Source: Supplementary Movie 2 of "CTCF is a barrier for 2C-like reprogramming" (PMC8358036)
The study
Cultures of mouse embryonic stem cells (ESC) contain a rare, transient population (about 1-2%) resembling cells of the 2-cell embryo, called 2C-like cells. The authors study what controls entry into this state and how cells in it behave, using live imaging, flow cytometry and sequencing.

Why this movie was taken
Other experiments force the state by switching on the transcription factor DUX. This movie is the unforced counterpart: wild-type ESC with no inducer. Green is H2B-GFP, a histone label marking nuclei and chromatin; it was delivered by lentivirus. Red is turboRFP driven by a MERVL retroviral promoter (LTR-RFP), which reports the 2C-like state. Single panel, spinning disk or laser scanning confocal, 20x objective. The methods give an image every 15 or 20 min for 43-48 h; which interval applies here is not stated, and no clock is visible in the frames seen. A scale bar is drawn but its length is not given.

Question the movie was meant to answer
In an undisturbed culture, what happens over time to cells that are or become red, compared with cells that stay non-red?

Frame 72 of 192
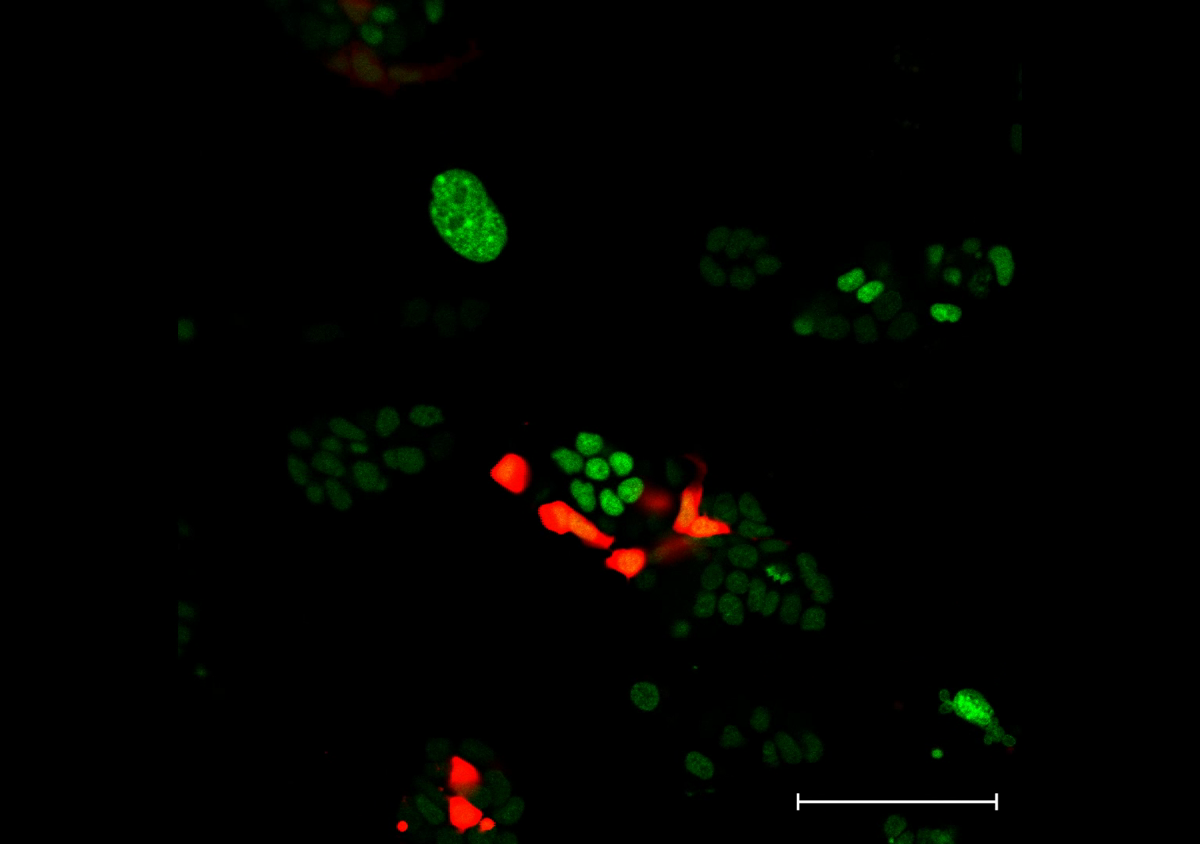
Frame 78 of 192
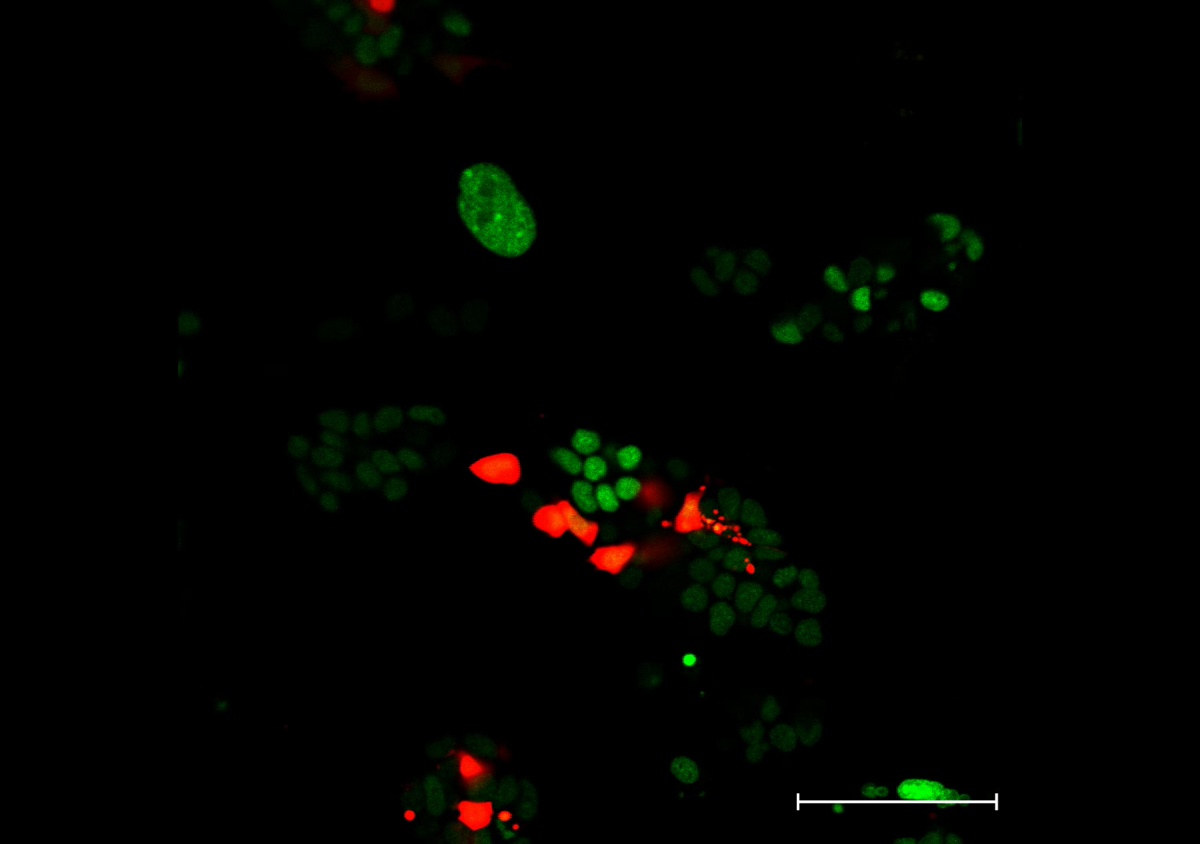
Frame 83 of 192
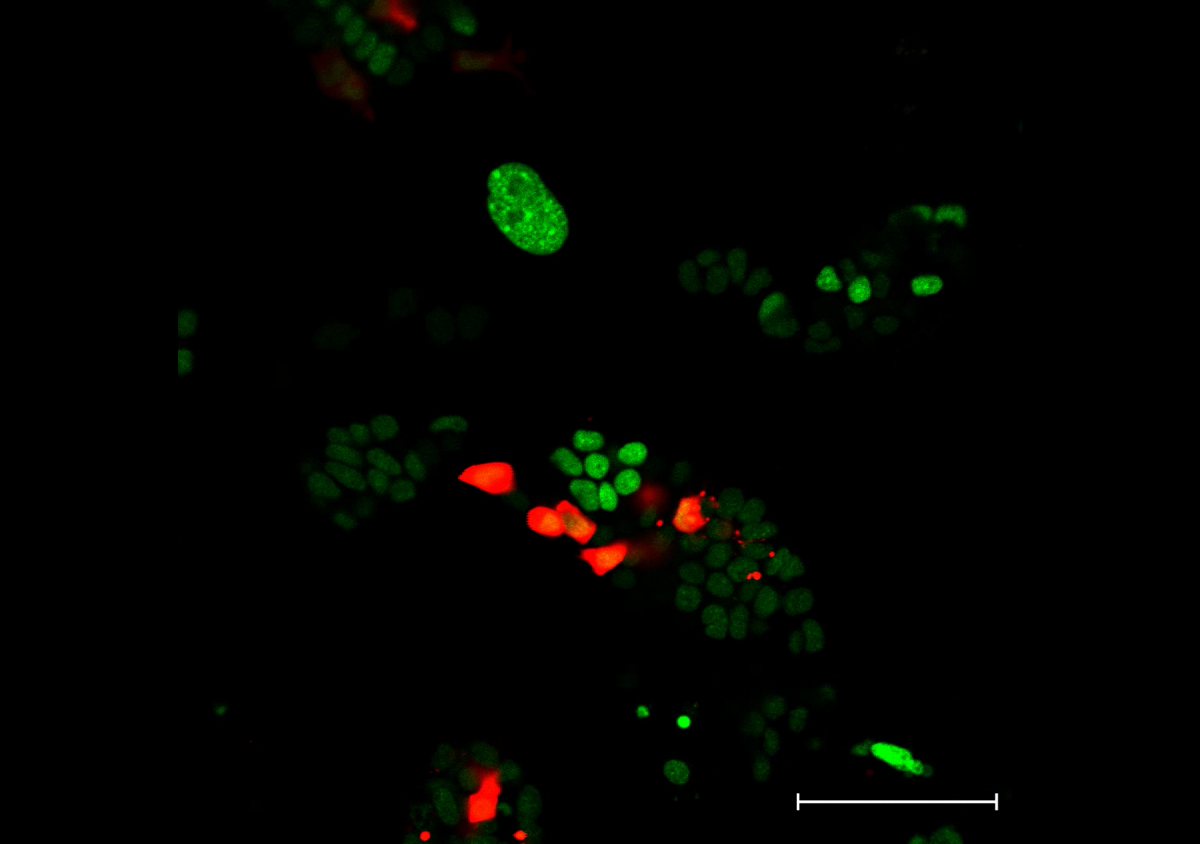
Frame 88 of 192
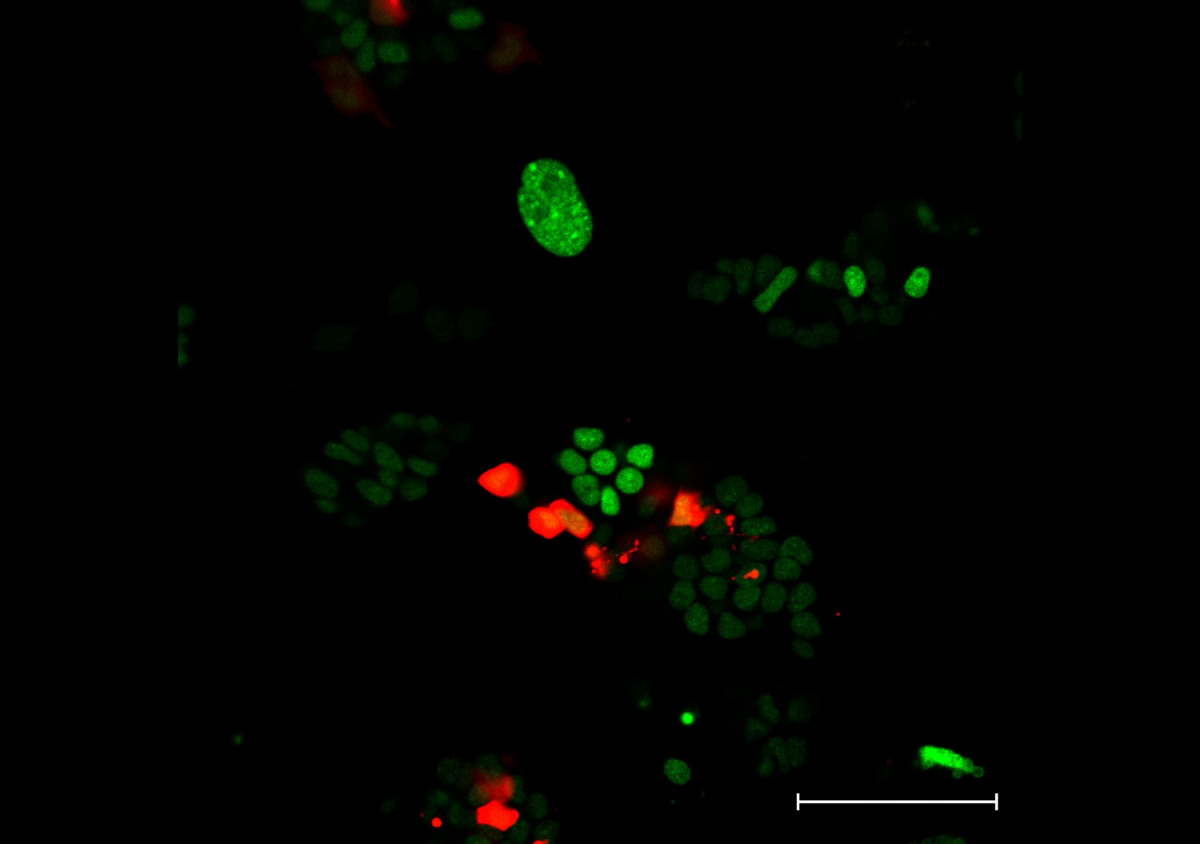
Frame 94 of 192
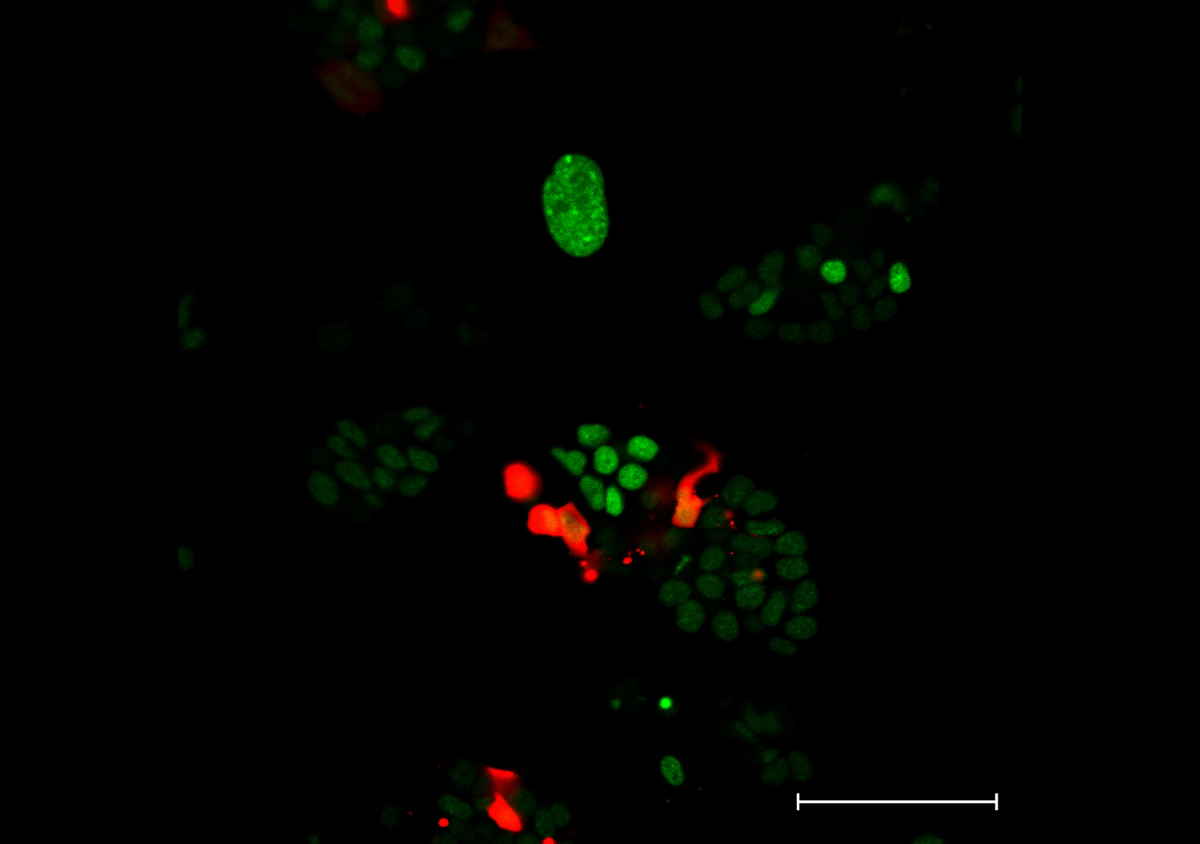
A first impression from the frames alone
Seven-cell cluster pauses for about a day, then divides in a clustered wave. Seen: the cluster divides quickly through about frame 61 and holds seven interphase nuclei to about frame 160. Most or all cells then enter mitosis by frames 161-186, including the one lying apart, while dim negative colonies divide throughout. Known: ESC cycles are usually well under a day. Inference: a shared and reversible delay, through clonal timing, H2B-GFP burden, crowding or a local signal.

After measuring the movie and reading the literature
Bright stem-cell cluster waits a day before dividing
In one undisturbed stem-cell film, six of seven brightly labelled cells in one cluster went about 25-30 hours between divisions and then divided within about five hours, but a few bright and dim cells elsewhere in the same film also went 20 hours or more without dividing, so the pause is not unique to this cluster and its cause is untested.

The cause of this pause cannot be tested here: there is one cluster, one focal plane and no cell-cycle reporter, and neither other movie is a usable control. What can be tested is whether the pause happened and whether it is peculiar to this cluster.

It happened. Four bright nuclei divide once at frames 48-61. One of eight daughters leaves focus. The other 7 of 7 stay undivided to frame 160 while their nuclei grow. Then 6 of 7 enter mitosis at frames 161-180, four nearly together and the isolated cell last. The seventh never divides in the film (at least 35 h). Times printed on the paper's figure of this field, and Movie 1's clock, give about 15 min per frame, so the six cycles last about 25-30 h.

It is not clearly peculiar. The first reader's 'divides quickly' rests on one visible round after at least 12-15 h. Dim colonies do not contrast cleanly either. Three early intervals in the left colony were 11-14 h, so those cells cycled while the cluster waited. But that colony later has its own gap, and two dim cells, one in each colony, stay undivided for at least 83 and 87 frames, over 20 h. Outside the cluster, two bright lineages also wait at least 80 and 86 frames. Counted mitoses per nucleus are no more frequent in dim colonies than in the cluster over its whole second cycle, although the dim counts are minima.

A signal from red cells is unlikely, since dim cells close to the same red group divide. Label or light burden remains a real rival. The best reading, at about even odds, is normal variation in cycle length, shared by cells that were born together and are probably related. Clonality and inheritance are inferred, and a possible shorter cycle in the mothers (weak) argues against simple inheritance.

Mouse ESC are already known to range from under 10 h to over 20 h with similar sisters, long cycles coinciding with Zscan4 activity (PMC4834046), and cousins are correlated (PMC7018508). The source pictures this cluster in Supplementary Fig. 2d, but the passages read discuss only red cells. What is left as new is one unreplicated example. Its use is a caution: in this movie the non-red cells are not a uniformly fast-dividing comparison group.

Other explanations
1. H2B-GFP load or light damage worse in bright cells (0.25). For: 2 slow bright lineages away from the central red cells; the left dim colony completed a cycle in 11-14 h during the first half of the pause. Against: 2 dim cells were as slow late; brightness also rises because undivided cells accumulate label. Needs graded label.

2. Culture-wide slowing (light dose, medium, crowding) as the sole cause (0.07; it may contribute to others). For: late gap in the left colony, late long dim tracks, low crude dim mitosis rates. Against: the cluster stalls from frame 61, before the left colony does; the right colony keeps producing mitoses through the gap.

3. Local signal from red cells (0.05). For: adjacency. Against: dim cells close to the same red cells divide at frames 94-100 and 127.

4. Covert long-cycle state such as Zscan4 activation without red signal (0.1). For: Zscan4 is linked to long cycles. Against: no marker here, no red signal in the cluster.

5. Missed out-of-plane divisions in the seven scored cells (0.03). Against: continuous tracks and growing nuclei. Not excluded for the unfocused eighth cell.

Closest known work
PMC4834046 (opened), the nearest: live mouse ESC lineages; cycles from under 10 h to over 20 h, sisters alike, G1 and S/G2/M both stretched, long cycles accompany Zscan4 activity, the next cycle is short. Same: long cycles, after which cells still divide, alike among relatives. Left as new: only one further example, at 25-30 h, beside 2C-like cells, without a phase or Zscan4 reporter.

PMC7018508 (opened): cycle lengths correlated in sisters to second cousins, in cancer cells and mouse ESC. Same: relatives in step. Differs: no bright-label group or 2C-like reporter.

Not opened (search summaries only): PMC8915856, FUCCI ESC lose S/G2/M by about 24 h after feeding and re-enter after a medium change; PMC8718804, blue-light toxicity in PC3 cells; PMC6541595, ESC cycle dynamics.

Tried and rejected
Frame duplication, splicing and saturation: none found. Automatic colony counts as a doubling-time control: rejected, the focal plane loses and gains nuclei. Automatic cluster counts vary from 6 to 9 in the gap when nuclei touch or defocus; eye-checked montages were used instead. Automatic dim mitosis detection: about 9 of 18 groups real in the left, 19 of 36 in the right, and at least one miss; rates are minima, yet they do not show dim colonies dividing faster overall, which goes against the first reader's contrast. Long automatic dim tracks often contain swaps or a mitosis; only 880, 919 and 526 were kept after viewing. Movies 1 and 3 as controls: not comparable. H2B-GFP total as DNA content: not valid, as label expression drifts.

